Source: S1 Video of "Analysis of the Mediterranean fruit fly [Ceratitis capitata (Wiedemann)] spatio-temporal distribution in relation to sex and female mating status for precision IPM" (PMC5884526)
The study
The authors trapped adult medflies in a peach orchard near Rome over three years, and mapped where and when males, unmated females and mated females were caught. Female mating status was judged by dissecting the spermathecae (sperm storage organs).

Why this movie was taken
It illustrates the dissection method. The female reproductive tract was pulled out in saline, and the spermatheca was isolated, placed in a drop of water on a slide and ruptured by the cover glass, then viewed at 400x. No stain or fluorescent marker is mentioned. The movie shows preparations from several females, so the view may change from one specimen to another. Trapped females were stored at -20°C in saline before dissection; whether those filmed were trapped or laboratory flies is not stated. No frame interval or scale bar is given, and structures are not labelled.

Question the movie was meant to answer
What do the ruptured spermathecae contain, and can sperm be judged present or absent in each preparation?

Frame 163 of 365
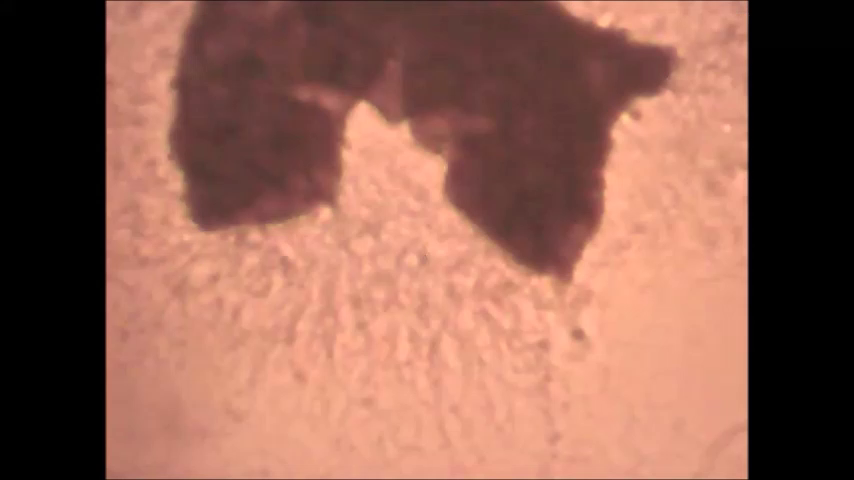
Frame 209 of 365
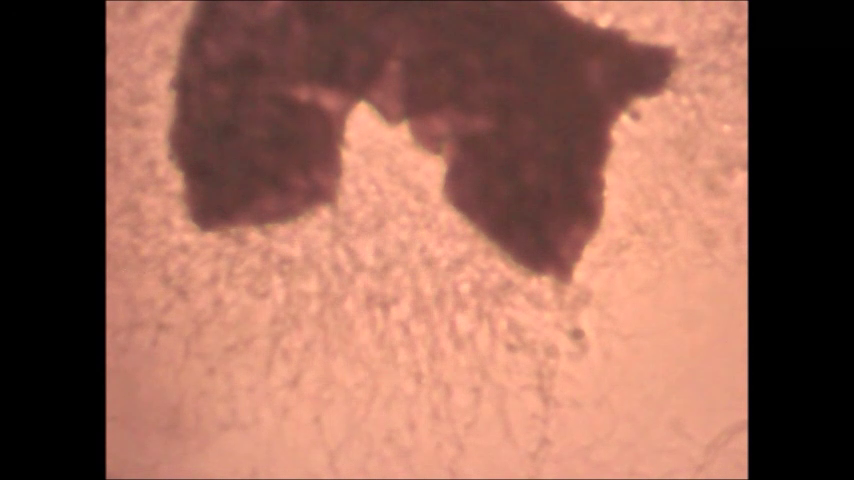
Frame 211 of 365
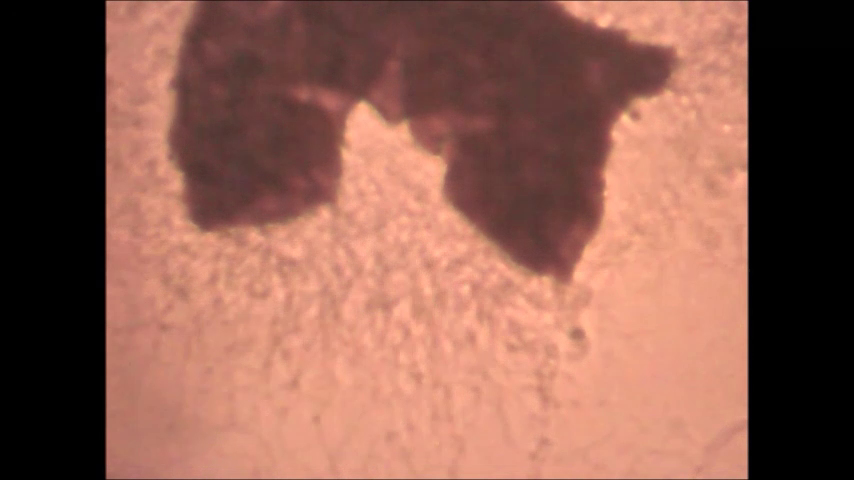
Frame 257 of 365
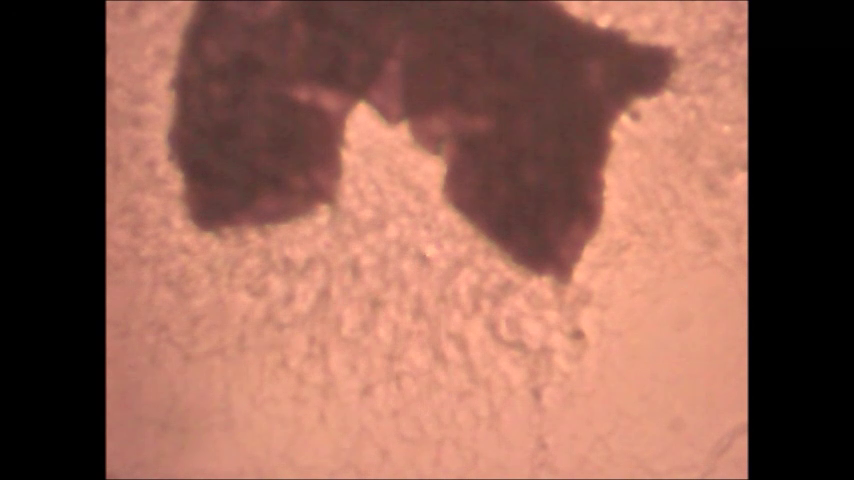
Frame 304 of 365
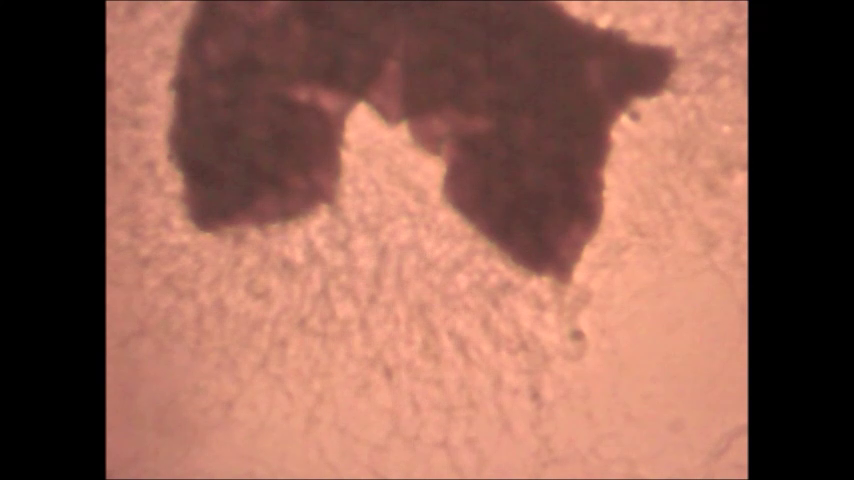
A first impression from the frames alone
The crowded sperm mass carries a strand pattern outward while its fringe and source stay put. Across the frame-by-frame notes, dark and light strands in the fan shift outward from the break. Meanwhile the capsule lobes, the granules in the notch and the outer fringe keep their places, so no net outflow is evident. Inference: tails held near the break may share bending waves, a collective (metachronal-like) behaviour that a sperm present/absent test would not look for. Slow creep of threads, or drift through the focal plane, is not fully excluded.

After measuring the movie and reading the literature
Outward ripples in spilled medfly sperm
In one burst medfly sperm store, the pattern in the spilled sperm keeps moving away from the break and slows with distance, but the film cannot settle whether this is bending waves on crowded tails or sperm creeping outward, and near the break it shows no sign of tails beating in step.

What cannot be tested comes first. The film has no tracer beads, no resolved sperm heads, no killed-sperm control, no frame interval and no scale. The cause of the movement therefore stays open.

What is seen is solid, but in one preparation of three. A broken spermatheca spills a fan of sperm from the notch between two dark lobes. Doubled images were removed, leaving 103 with no looping. In 23 of 26 active windows the pattern moves within 45 degrees of straight out from the break, while time-shuffled images lose the preference. It moves about 2-2.5 pixels per distinct image just below the notch and about half a pixel further out, steadily through the clip. Granules in the notch and the capsule stay still, and there is no outward excess in the tangential control.

The first reader's statement that the fringe stays put is wrong. It moves outward by roughly 4-9 pixels in ten images, with weak correlation, and thread coverage rises in all four outer bands.

Two explanations remain close. Bending waves on crowded, roughly radial tails fit the undepleted source, the nearly steady texture and the short life of each feature. Outflow of sperm fits the slowing with distance and the creeping fringe. In the second clip, free threads plainly move bodily and score high in the same directional test, so that test does not favour waves. I put waves at about 50% and outflow at about 40%; a mixture is likely.

Collective, in-step beating is not demonstrated. My first test for it, based on texture width, failed on simulated coherent tails and is withdrawn. A transverse-velocity test does separate simulated cases. Near the break the fan is no more coherent than the still capsule. The outer fan and the first clip's bundle are slightly higher, so weak coherence or shared drift there is possible.

Locally directed motion also occurs in the other two clips, in 22 of 31 and 22 of 68 windows; I had first missed this. The common outward direction is what is particular to the third clip.

The source paper scores sperm as present or absent. I found no passage on their movement, and the figures and supplements I opened show catches, a trap and semivariograms. The nearest paper opened reports dissected Drosophila sperm masses with tails beating at many frequencies, and packed sperm whose tails beat while heads stay still. What is added here is an outward bias measured in a single medfly preparation, probably an ordinary consequence of aligned, active or escaping sperm.

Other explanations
1) Material outflow by gliding sperm, coverslip pressure or swelling in water (about 40% as the main cause). For: speed falls with distance, fringe creep and rising coverage, and bodily thread movement in clip 2. Against: steady texture profile and an unemptied source, unless sperm enter from and leave to other focal planes. 2) Metachronal (in-step) coordination as the main cause (about 5%). A transverse-velocity test separates simulated coherent from independent tails (correlation at 9 and 12 px: 0.68, 0.51 versus 0.30, 0.12). Clip 3 centre gives 0.24, 0.13, about the still-capsule level of 0.22, 0.09, so no coherence is detected there. Against that negative: the outer fan gives 0.36, 0.25 and stays at 0.10 at 40 px, and clip 1's bundle gives 0.41, 0.28; weak coherence or shared drift is possible there. The simulation is idealised. 3) Stage or focus drift or compression (about 3%): controls in checks speak against. 4) Temporal aliasing giving a false direction (a few percent): smooth change between images argues against, but frame rate is unknown.

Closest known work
PMC10786823 (passages opened), Drosophila WDY: sperm masses torn from the tract contain tails beating at a range of frequencies; a single-tail kymograph shows a travelling wave; in packed seminal vesicles heads generally stop while tails beat vigorously. Same: crowded, active fly sperm. Differs: species, organ, and isolated tails measured; a common outward pattern in the mass is not in the passages read. What is left as new is only that measured outward bias in one medfly preparation. PMC3098850 (passages opened): most Drosophila sperm swim backward in the female tract; individual direction, not mass patterns. PMC8859485 (passages opened): crushed Ceratitis spermathecae, sperm counted. PMC5371960 (keyword search inside): D. suzukii dissection for mating status; no motility passage found. PMC4528573 (abstract only): metachronal waves in Volvox, a structured surface array.

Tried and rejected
Withdrawn: the texture-width test of coherence between strands. On simulated tails it gave half-widths of 4 px for coherent and 3 px for independent, so it cannot tell them apart. Withdrawn: the idea that clips 1 and 2 lack directed motion, overturned by a check. Rejected: looped or cut frames, drift, chance direction, strict fringe immobility. Clear beat rhythm: not found. Waves versus transport: not resolved; free threads in clip 2 move bodily.

